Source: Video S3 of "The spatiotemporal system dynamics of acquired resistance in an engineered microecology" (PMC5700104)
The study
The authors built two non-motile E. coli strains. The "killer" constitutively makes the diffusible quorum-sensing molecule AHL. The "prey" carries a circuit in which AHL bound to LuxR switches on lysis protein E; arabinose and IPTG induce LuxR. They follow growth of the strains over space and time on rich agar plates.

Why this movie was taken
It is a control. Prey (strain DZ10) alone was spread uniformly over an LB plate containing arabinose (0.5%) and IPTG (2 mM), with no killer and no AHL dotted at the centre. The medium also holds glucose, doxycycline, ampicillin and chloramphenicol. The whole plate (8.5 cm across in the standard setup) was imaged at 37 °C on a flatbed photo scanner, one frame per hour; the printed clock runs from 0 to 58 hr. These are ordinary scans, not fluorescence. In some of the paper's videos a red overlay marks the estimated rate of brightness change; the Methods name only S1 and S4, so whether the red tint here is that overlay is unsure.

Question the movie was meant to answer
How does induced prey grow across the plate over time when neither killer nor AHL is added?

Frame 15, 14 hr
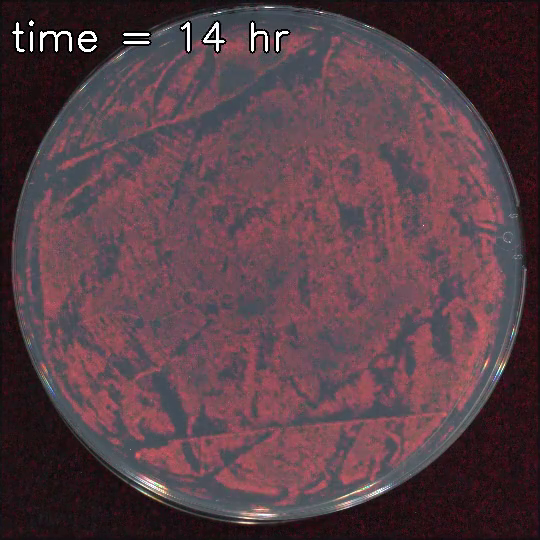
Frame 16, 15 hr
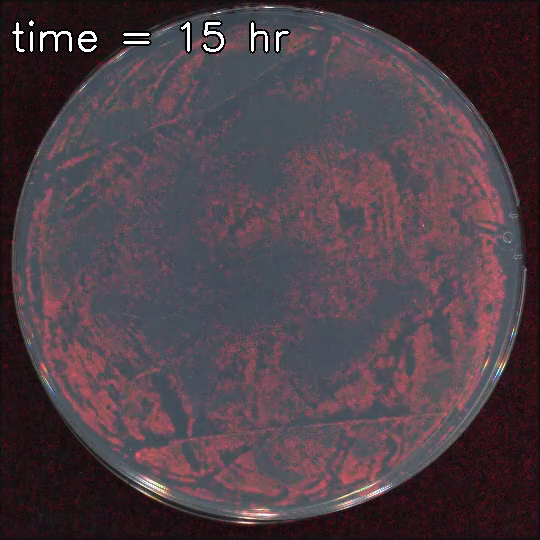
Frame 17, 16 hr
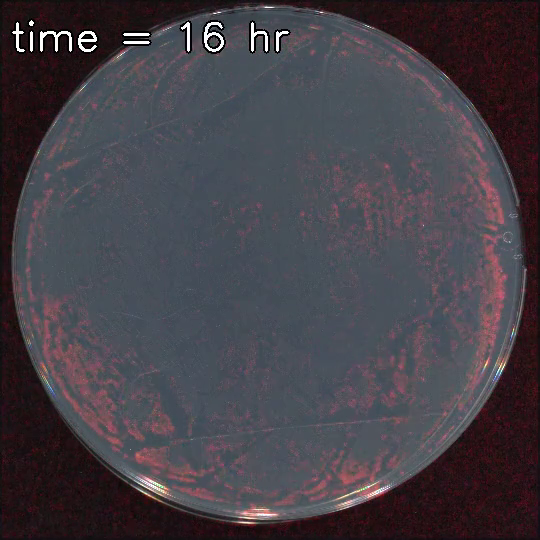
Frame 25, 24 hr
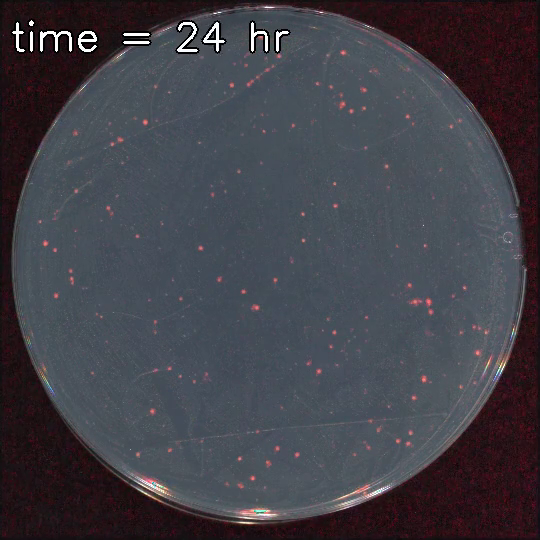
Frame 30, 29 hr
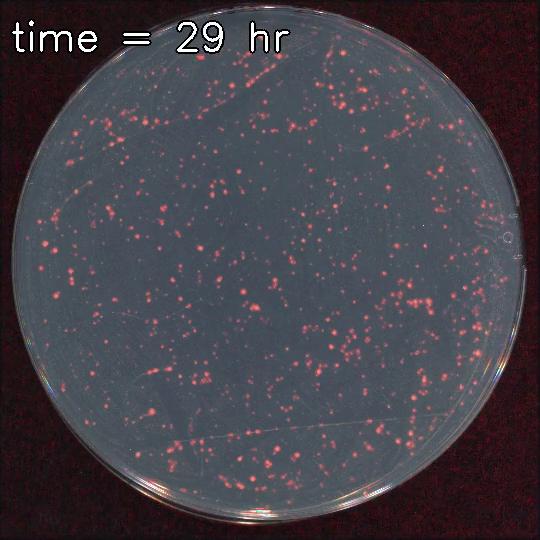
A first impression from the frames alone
Induced prey without AHL stop as a thin lawn while usable resources remain. Frames: lawn haze nearly stops thickening across the interior by about 14 hr and at the rim by about 16 hr. From 18 hr many dense colonies rise inside that lawn, including the middle, while the lawn itself never resumes rapid growth or clears. Nutrient exhaustion alone therefore fits poorly. Known: the medium holds glucose, which can repress arabinose promoters, and E can leak from lux promoters. Guess: the lawn grows while glucose keeps the arabinose-driven part of LuxR induction low; when glucose falls, LuxR and leaky E rise and growth halts. The arrest would then be a delayed circuit switch caused by the cells' own metabolism, with no AHL needed. Plain LuxR burden, acid or an exhausted preferred nutrient remain alternatives.

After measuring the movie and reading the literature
Lysis-circuit lawn stalls early without its trigger
On one plate, bacteria whose lysis-circuit sensor was switched on stopped as a thin film although its chemical trigger was not added, while uninduced bacteria and a clone with a broken lysis gene grew about three to four times denser; a leak of the lysis gene is the likeliest cause, but it was not measured, and the idea that falling glucose sets the timing is untested.

Tests that are missing come first: glucose, LuxR, protein E and viability were never measured, no same-day matched plates exist in the movies, and the only E-broken strain is a selected clone. The cause is therefore inferred.

What is seen: prey carry lysis gene E, meant to fire when induced LuxR meets AHL. In S3 LuxR was induced but no AHL was added. The lawn still stalls, at 4.23 grey levels; 269 of 319 spatial blocks gain less than half a level from 16 to 24 h. Colonies then rise inside it, from 22 at 17 h to 1273 at 57 h, so usable resources remain. The lawn neither clears beyond agar drift nor regrows fast, although it brightens slowly late on.

The other movies supply partial controls, one plate each. The uninduced parent reaches 16.28, with 1 of 325 blocks stalled. PreyR2, which has a transposon in E, reaches 12.19 with inducers and 11.93 without (3 of 322 and 1 of 319 stalled). Inducers barely affect that clone, even with a killer present, which argues against starvation and plain LuxR burden. The best explanation, about 70%, is that induced LuxR lets E leak without AHL and that colonies are escapees.

Evidence against a simple account: induced PreyS2 does not stall (14.73, still rising) although no E mutation was reported, so intact E with inducers is not sufficient in every clone. S2 stalls in its outer ring (91 of 99 blocks), but AHL was dotted there, so it is not an AHL-free repeat. S3's slowing at 12 h coincides with slowing in S8, S7 and S2, which weakens any claim about a sharp late switch, although at matched density S3 is clearly slower (0.19 per h against 0.42-0.52).

The glucose timer is untested. Local density, elapsed time, plasmid copy number and glucose could each set the delay; block analysis does not separate them.

The source paper plots this plateau (Fig. S1B) without discussing it, and attributes low density on inducer plates to AHL sensitivity; this plate shows a low lawn without added AHL. Its Fig. S4 lacks an inducer-only streak. The nearest known result is Marguet 2010: E behind the luxI promoter limits density without LuxR or AHL, and glucose prevents it. What remains new is modest: on one plate, an inducer-dependent stalled surface lawn with later colonies.

Decisive test: same-day parent and engineered E-deleted prey, with and without inducers, over graded glucose, measuring LuxR, plasmid copy number, pH and viability at 10-18 h.

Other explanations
Cause of arrest. LuxR burden or inducer toxicity without E: PreyR2 12.19 with and 11.93 without inducers argues against, but in a selected clone; about 10%. Another difference between PreyR2 and parent, or plate/batch difference: about 10%. AHL contamination or carry-over: no radial kill zone in S3, not excluded; about 6%. Nutrient, acid or oxygen exhaustion alone: same medium carries 12-16 levels of lawn elsewhere and about 1270 later colonies here; about 3%. Display artefact: overlay is real but green signal and colonies persist without it; about 1%.
Timing, if E leaks: density-dependent plasmid amplification (Marguet 2010) about 35%; slow LuxR/E build-up, growth phase or oxidative stress (the authors raise the last two for waves) about 40%; glucose release of the arabinose promoter 10-15%; unknown remainder. Block data do not separate them: plateau vs t90 Spearman 0.01, p=0.78.

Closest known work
PMC2912849 (Marguet 2010; opened), nearest: E behind the luxI promoter limits E. coli density without luxR or luxI; proposed cause is density-dependent plasmid amplification raising basal E; glucose abolishes oscillations and plasmid amplification; solid-phase growth arrest and lysis are mentioned. Same: AHL-free E leak, density limit, glucose link. Left as new: the stall here appears only with LuxR inducers (1 induced vs 1 uninduced parent plate), as a stable thin lawn with later colonies.
PMC9023504 (opened): says leaky QS expression hinders growth when products are toxic; no lysis lawn.
PMC4132116 (opened): artificial killing circuits; my terms gave no match, so little was read.
Not opened, abstracts or openings only: PMC8813983, PMC10933106 (kill-switch escape and stability), PMC4305986 (lysis-gene density control).

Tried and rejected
Red channel: overlay. First comparison used the 40th percentile for S3 and medians elsewhere, exaggerating the contrast; redone with one estimator: 3.8-fold vs S5 and 2.9-fold vs S8, not more than fourfold. Counting S2 as an AHL-free repeat: withdrawn. Brake beginning only after 13 h: withdrawn, since by density S3 is already slower at 12 h and by clock several plates slow at 12 h. Density trigger vs clock: not separable, onset estimates unreliable. Lawn clearing: not above drift. Searches for glucose/arabinose-timed arrest and leaky-lysis lawns gave no direct match.

